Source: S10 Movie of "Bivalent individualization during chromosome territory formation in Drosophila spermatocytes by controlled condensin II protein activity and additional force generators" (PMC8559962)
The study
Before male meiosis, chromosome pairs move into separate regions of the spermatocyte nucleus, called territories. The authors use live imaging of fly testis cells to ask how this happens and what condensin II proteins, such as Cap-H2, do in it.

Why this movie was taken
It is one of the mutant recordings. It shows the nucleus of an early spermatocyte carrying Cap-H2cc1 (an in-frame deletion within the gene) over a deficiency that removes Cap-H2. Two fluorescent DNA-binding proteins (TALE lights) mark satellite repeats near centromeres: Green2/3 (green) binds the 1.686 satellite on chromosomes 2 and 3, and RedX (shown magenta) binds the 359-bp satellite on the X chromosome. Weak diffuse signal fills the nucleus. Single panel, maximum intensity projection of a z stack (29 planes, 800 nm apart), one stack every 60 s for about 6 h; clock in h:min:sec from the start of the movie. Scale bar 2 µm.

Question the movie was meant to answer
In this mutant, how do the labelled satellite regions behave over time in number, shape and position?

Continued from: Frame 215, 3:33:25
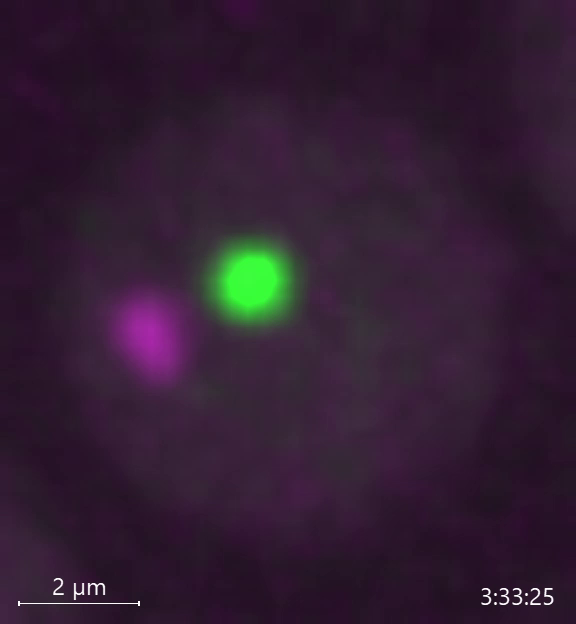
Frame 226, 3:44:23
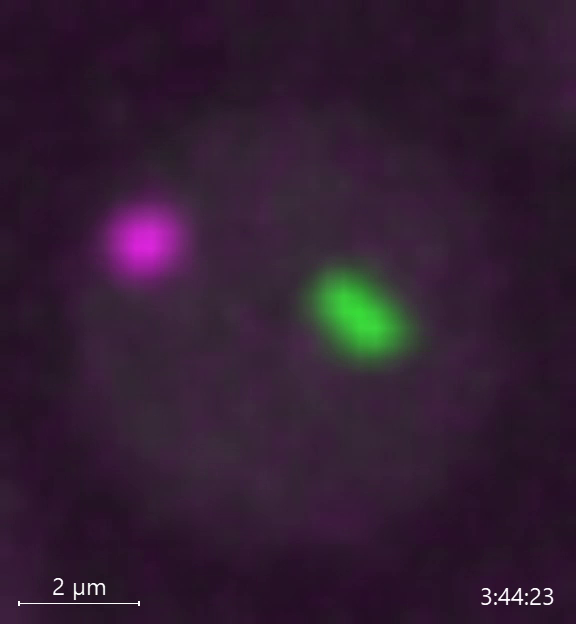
The chromatin tilts, then swings, carrying the X pericentromere and the chromosome 2/3 association further apart than at any earlier point. Projected separation rises from 2.0 to about 3.0 µm by 3:39:24 with little change in direction, as a roll would produce. After 3:40:23 the X satellite's direction from the 1.686 cluster swings by nearly 40° in four minutes. In the last two, the loci move in opposite senses and reach about 3.7 µm, with the X at the nuclear edge and the cluster beyond the centre. That exceeds the previous maximum of 3.5 µm slightly, so some real withdrawal is possible, but the axis may simply lie flatter now.

The round autosomal cluster opens into a clear oval and dims, probably as its repeats spread or turn side-on, or shift in depth. Its axis lies about 30° off the X direction. No second focus separates, so chromosomes 2 and 3 remain unresolved. The X focus rounds up and brightens, so its earlier elongation was not lasting loosening.

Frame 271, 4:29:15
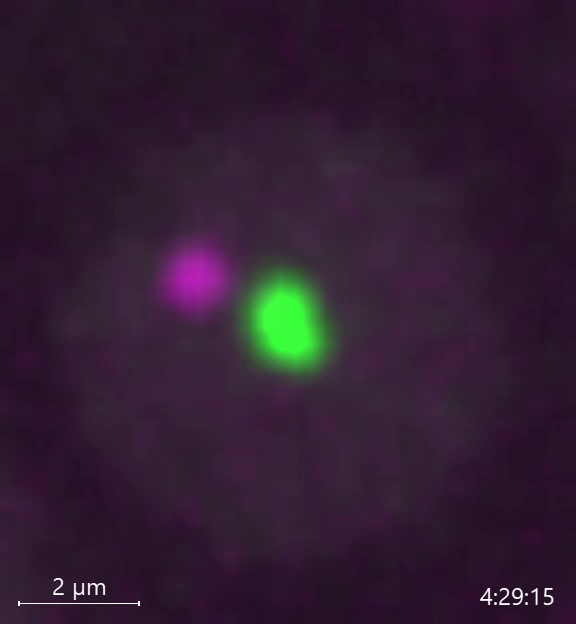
The association between the chromosome 2 and 3 centromeric regions opens further than at any earlier point, then closes and partly reopens. By 3:49–3:51 the 1.686 repeats form a dumbbell of two similar lobes about 0.8–1.1 µm apart, joined by a bright bridge, and they hold it for some six minutes. The lobes draw together by 3:57–3:59, with a brief reopening at 4:00:20, and merge by 4:07:19. They then lengthen again into a rod about 1.9 µm long from 4:11:18 to 4:20 before rounding up. The lobes probably are separate loci, perhaps the chromosome 2 and 3 bivalents, though partly separated homologs would look the same. This makes a tail of loose repeats too simple a reading. With condensin II impaired, the lobes may be pulled apart without resolving their link, although end-on viewing could explain some of the closure.

The X direction swings about 45° forward by 3:49, back by 60–70° by 4:23, then forward again. Separation rises to 3.9 µm at 3:48, falls to 1.6 µm at 4:08, recovers to 3.6 µm and ends near 1.7 µm, so the wide separation was not lasting withdrawal. The final cluster is compact and much brighter, probably from overlapping loci or depth. The nucleus has not clearly grown.

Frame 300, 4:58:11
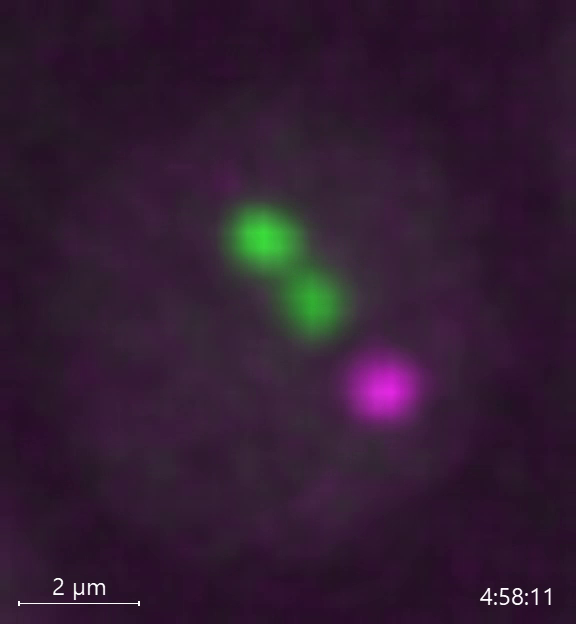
The pericentromeric association between chromosomes 2 and 3 closes and reopens, wider than before but still unresolved. The 1.686 repeats lengthen into a rod by 4:34:15, shorten to a bright focus with a dim shoulder at 4:43:13, then part into two lobes from 4:50:12. These lie about 1.1 µm apart at 4:53:11 and 1.5 µm at 4:57:11, when the signal between them falls to about a third of the weaker lobe, and are back to 1.3 µm with a stronger bridge a minute later. The return of similar-sized lobes strengthens the case for two separate loci. The brighter lobe switches repeatedly between the X-facing and the far one, so neither is consistently dominant. Probably a residual chromatin link, left unresolved by weak condensin II, lets the loci part and regroup, with tilt adding to the apparent changes.

The X satellite passes across the whole autosomal cluster in projection, overlapping it from 4:30:15 to 4:34:15, and then rocks by about 35°. Its projected separation reaches about 4.2 µm at 4:49:12, a new maximum, but falls to about 2.1 µm at 4:55:11, so there is no lasting withdrawal. From 4:55 it swings nearly 45° and lines up with both lobes, having been about 50° off their axis shortly before, so a persistent taut link to the X is unlikely.

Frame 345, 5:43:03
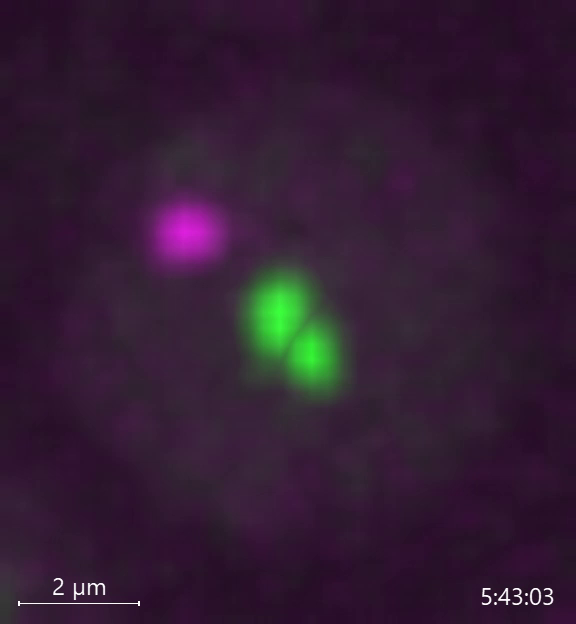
The chromosome 2 and 3 association opens to its widest so far, closes, and opens and closes a second time, still unresolved. The 1.686 lobes overlap or merge until about 5:15, part to 1.5 µm by 5:21:07, and stay 1.6–1.9 µm apart from 5:23 to 5:28. They draw together by 5:32, are one irregular mass at 5:35:04, spring apart again to 1.5–1.8 µm at 5:37–5:40, and end about 0.9 µm apart. At the widest, two compact foci are joined only by weak signal, about 15–30% of lobe intensity. At 5:27:06 and 5:38:04 this signal runs as a bowed strand beside the straight line between them. That favours separate loci tethered by a chromatin thread which carries some of the repeat and is longer than the gap, so it is not simply drawn taut. Loop formation by condensin II would probably help resolve such a link. Tilt may explain part of the closure, and which chromosomes form each lobe remains unknown.

The X satellite recoils about 15°, then from about 5:08 turns in one sense, including about 120° between 5:21:07 and 5:28:06, before backtracking by about 40° after 5:38. The lobe axis turns roughly 90° in the 5:21–5:28 burst, so it follows only loosely. The X stays mostly 3.8–4.4 µm from the cluster from 4:59 to 5:21:07, its widest, most sustained separation, but ends at 2.4 µm. Its dimming at 5:05:09 reverses, so it probably reflects depth. It never splits.

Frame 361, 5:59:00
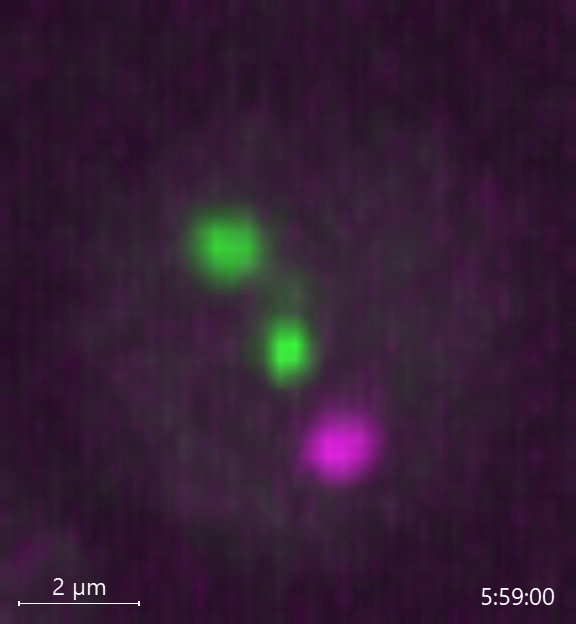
The association between the chromosome 2 and 3 centromeric regions opens and closes twice more, then stays open for the last eight minutes, but a strand still joins the two parts. The 1.686 lobes part from 0.9 to 1.4 µm at 5:44:03, close to 1.0, reopen to 1.4 µm at 5:48:02 and are nearly touching (0.8 µm) at 5:49–5:50. They then separate to 1.9 µm by 5:52:02 and finish about 2.0 µm apart, only slightly beyond the previous widest opening. The signal between them is weakest at 5:56:01. At 5:58:01 and 5:59:00 a curved strand is plainly visible from one focus to the other, at roughly a quarter of lobe intensity. They now look like two foci on a tether: 1.686-bearing chromatin still spans the gap, so disengagement is not complete.

One focus stays roundish while the other stretches into a rod about 1.3 µm long, dims, then becomes compact just as the strand appears. The rod probably contains extended repeats, some of them drawn into the strand, or partly separated homologs or chromatids, with tilt contributing.

The X satellite overlaps one lobe at 5:44:03 and the other at 5:52:02 as it crosses to the opposite side, probably at another depth as the nuclear contents roll, and then stays beside the second focus until the final minutes. It never splits, and the nucleus, about 7 µm across, has not grown. Thus separation in this mutant cell is at best late and partial.

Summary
This early spermatocyte nucleus must move its chromosome pairs into separate territories before meiosis I, with condensin II impaired. At 0:00:00 the 1.686 repeats of chromosomes 2 and 3 form one focus, probably paired homologs plus a non-homologous association. The X satellite already lies about 2 µm away. For six hours the chromatin turns, rolls and rocks in bursts, which fits rotation of the nucleus or its contents.

Until about 3:44 the autosomal cluster alternates between compact and tailed or oval without splitting. By 3:49–3:51 it forms two lobes, which then repeatedly close and reopen, with widest openings of about 1.1, 1.5, 1.9, 1.8 and finally 2.0 µm. The repeats probably stay linked while being pulled apart: at 5:27:06, 5:38:04 and 5:58:01–5:59:00 a thin, bowed strand of 1.686 signal spans the gap. The X satellite stays single, and its distance from the cluster fluctuates up to 4.4 µm without lasting withdrawal. The nucleus, about 7 µm across, does not grow.

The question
The movie answers this. In number, the 1.686 repeats go from one focus (0:00:00) to two tethered foci (5:59:00), after reversible openings; the X repeats remain one. In shape, the autosomal cluster is round, tailed (1:45:42, 2:41:33), round again (3:33:25), then bilobed (3:51:22, 4:57:11, 5:27:06). The X focus only briefly elongates. In position, all loci move widely, with no stable territories evident.

Separation of chromosomes 2 and 3 is therefore late, hesitant and incomplete. In the study's control recording with the same probes (S8 Movie), one focus becomes bilobed, then parts to about 3 µm within minutes; a thin strand seen at 170 minutes is gone by 172, and the two foci stay apart for the remaining ten minutes. In its other Cap-H2 mutant recording (S9 Movie) the repeats stretch into a long rod that does not split. These comparisons suggest that condensin II mainly helps sever the last link and not start the pulling apart. They rest on single cells, the projection mixes tilt with real distance, and the probe cannot tell 2 from 3.

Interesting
1. The chromatin rotates in bursts with recoils. The control nucleus turns about as fast (a typical change of 10–11° per minute in the X direction in both), so the motion does not appear to be a mutant effect. Cytoskeletal forces passed through the nuclear envelope could help pull associations apart. I am fairly sure of the motion, not of its cause. Tracking in 3D with an envelope marker, then depolymerising microtubules or disrupting LINC complexes, would test this.

2. The autosomal lobes part to nearly 2 µm and come back within minutes, and the strand between them is bowed. This suggests a flexible tether longer than the gap, perhaps entangled DNA; in other work Cap-H2 mutants keep chromatin bridges between homologous and non-homologous chromosomes into anaphase I (PMC2562520). I am moderately confident, since tilt contributes. Distances in 3D across many mutant and control cells, plus FISH for bridging DNA, would test it. Acute condensin II loss could show whether the link persists without it.

3. The two final foci differ, one broader, the other smaller and, in the last frame, brighter. They could be chromosomes 2 and 3 with different repeat amounts or packing, or partly separated homologs. My confidence is low, because depth affects brightness and the brighter lobe changed repeatedly. Chromosome-specific FISH after imaging would identify them.

